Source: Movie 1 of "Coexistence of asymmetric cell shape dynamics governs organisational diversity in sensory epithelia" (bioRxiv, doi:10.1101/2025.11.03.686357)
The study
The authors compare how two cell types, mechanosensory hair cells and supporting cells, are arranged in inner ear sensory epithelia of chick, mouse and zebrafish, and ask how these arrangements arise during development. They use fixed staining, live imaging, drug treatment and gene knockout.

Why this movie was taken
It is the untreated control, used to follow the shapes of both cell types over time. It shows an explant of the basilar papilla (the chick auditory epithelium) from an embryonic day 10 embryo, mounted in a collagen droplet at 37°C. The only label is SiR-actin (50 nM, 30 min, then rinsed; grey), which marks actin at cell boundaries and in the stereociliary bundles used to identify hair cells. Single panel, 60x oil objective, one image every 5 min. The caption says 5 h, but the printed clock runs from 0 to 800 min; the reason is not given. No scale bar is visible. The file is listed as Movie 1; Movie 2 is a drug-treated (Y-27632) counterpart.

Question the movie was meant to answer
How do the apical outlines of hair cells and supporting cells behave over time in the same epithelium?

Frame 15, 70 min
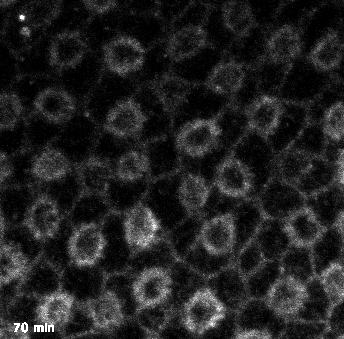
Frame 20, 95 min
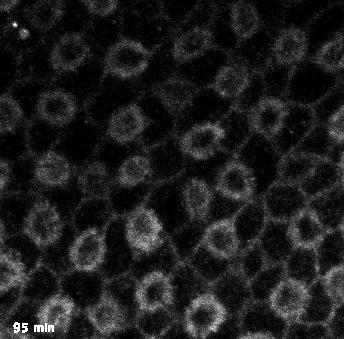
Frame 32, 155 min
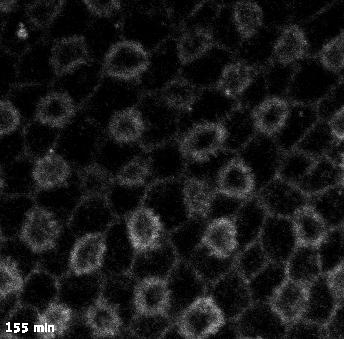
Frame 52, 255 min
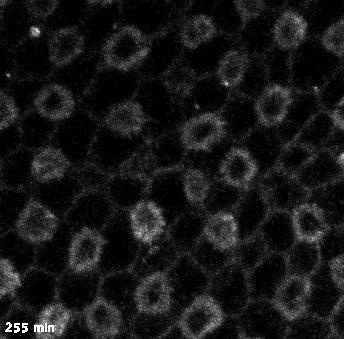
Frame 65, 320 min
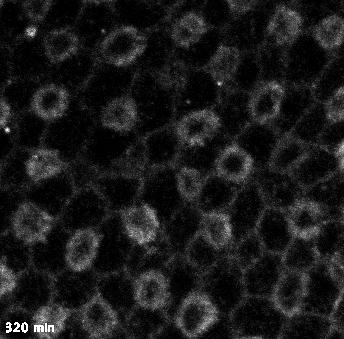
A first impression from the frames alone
Hair-cell outlines stay steadier than supporting-cell outlines in the same sheet. Seen: hair cells keep thick, near-circular rims while thin-bordered supporting cells between them change area and outline without clear hair-cell neighbour exchange. The earlier tracing gave mean circularity of about 0.95 (hair cells) and 0.84 (supporting cells), with changes of about 0.017 and 0.040 per hour; part of each rate is tracing noise. Inference: supporting cells may act as the compliant phase that absorbs fluctuations, letting hair cells behave as stiff inclusions. Stiffness and tension are not measured, and thin faint borders are harder to trace than thick rims.

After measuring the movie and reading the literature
Hair cells change shape less than their neighbours
In one cultured chick hearing epithelium, most supporting cells (25 of 29) varied more in roundness over an hour than the typical hair cell; this is the source paper's own result, and its size depends on how the outlines are drawn and which shape measure is used.

The movie shows an actin-labelled chick basilar papilla in which hair cells appear as thick rounded rims among thin-bordered supporting cells. The first reader said hair-cell outlines are steadier. For circularity that is confirmed in this explant; for other measures it is not secure. It is the source paper's own published result.

What could not be tested comes first. There is no second control movie, no junction-only marker and no measure of stress or stiffness. The drug movie could not be segmented well enough (40 of 235 supporting cells passed).

I registered frames 13-84, averaged 30-min windows and outlined 16 hair cells and 29 supporting cells. Odd and even frames were segmented separately so that random tracing noise cancels. Over 60 min, 25 of 29 supporting cells by rim edge, and 23 of 29 by rim ridge, varied more in circularity than the hair-cell median. Among supporting cells traced about as well as hair cells the counts were 13 of 15 and 15 of 19, and the ratio 2.7 and 2.0. Dimming hair cells by computation did not make them look unstable. Including every seeded cell, with the poorly outlined hair cells, kept the difference (p=0.011).

Several measurements narrow the claim. The distributions overlap: 11-15 of 29 supporting cells exceed the most variable hair cell. By ridge, area change is equal (ratio 1.04) and elongation not distinguishable (1.23); by edge both are about 1.7-fold. After local tissue motion is removed, hair-cell/supporting-cell borders moved about as far as supporting-cell/supporting-cell borders (1.43 and 1.65 px, p=0.32). One bright round cell outside the hair-cell set faded to a faint triangle; focus or identity could explain it. Contact changes were few and none is secure.

The compliant-phase idea is an inference; shared borders do not say which cell drives a change. In mouse cochlea, Cohen et al. noted rounder hair cells with less shape change, modelled them as less compressible, and showed by ablation that supporting-cell surfaces deform more.

The source paper reports 0.01 and 0.08 per hour and plots them in Fig. 3H-I, citing this movie, with the drug in Fig. 4J-K; Figs S2, S3 and S5 are static. Its supporting-cell value is near my uncorrected figure and above the corrected one, which suggests, but does not prove, a noise contribution. What remains is a caution about contour choice and noise.

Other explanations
1. Tracing noise on thin faint SC borders. For: SC half-to-half circularity noise is about 4 times HC noise. Against: difference remains after cross-half correction, in 15-19 low-noise SCs, and after HC dimming. Segmentation errors shared by both halves, and border thickness, were not matched. About 10% as the whole explanation.
2. Circularity is insensitive near a circle. A first swap looked in favour: HC displacements put on SC shapes gave 0.027-0.045 against 0.016-0.022 for HCs' own. With the same shuffling on both, HC displacements gave as much change on HC shapes (0.045 on HC, 0.038 on SC by ridge; 0.026 and 0.023 by edge), so the rise came from shuffling. No support, but shuffling adds roughness and the test is imperfect. About 5%.
3. The rim or cap is actin inside the junction and need not follow it. For: in Movie 2 a gap separates disc and junction; ridge and edge answers differ in Movie 1. Against: in Movie 1 SC borders abut the rim. About 35% that it contributes to the edge-based ratio.
4. Selection of persistent round cells. Three of four left-out HCs were variable, partly through bad outlines. One further bright round cell, not seeded as HC, fell from 1.6 to 0.83 times the HC median and became a faint triangle by frame 46 while neighbours stayed visible; local focus and cell identity cannot be separated. Reduces, does not abolish, the difference (p=0.011 with all seeds, that one cell not included).

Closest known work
Source preprint 10.1101/2025.11.03.686357, opened (passages, figures): same movie, same claim.
PMC7550578 (Cohen et al. 2020), opened in passages: HCs in mouse cochlear movies seem rounder than SCs and exhibit less change in shape; modelled as less compressible and more contractile; after laser ablation SC apical areas change more. Same observation and mechanical idea; differs in species and organ, and measures area after ablation rather than spontaneous circularity change.
PMC9114303, not opened (abstract opening only): stiffness of mouse and chick utricle surface and F-actin bands; different organ and question.
Left as new: only the caution that area, elongation and border motion do not clearly follow the circularity difference in this explant.

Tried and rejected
Raw circularity change: noise-loaded. Raw radial displacement in px favoured a larger SC change (60 min medians 1.0 vs 1.7) but was not size- or noise-matched, so not relied on. Near-circle metric artefact: first swap misleading, controlled swap no support. Contrast artefact: HC dimming did not reproduce SC behaviour. Border motion without affine correction gave the same answer (2.41 vs 2.25 px); a check stopped with an error after printing medians and was rerun. Movie 2 values unusable. Frames 86-161 not measured: contrast fell and drift grew.

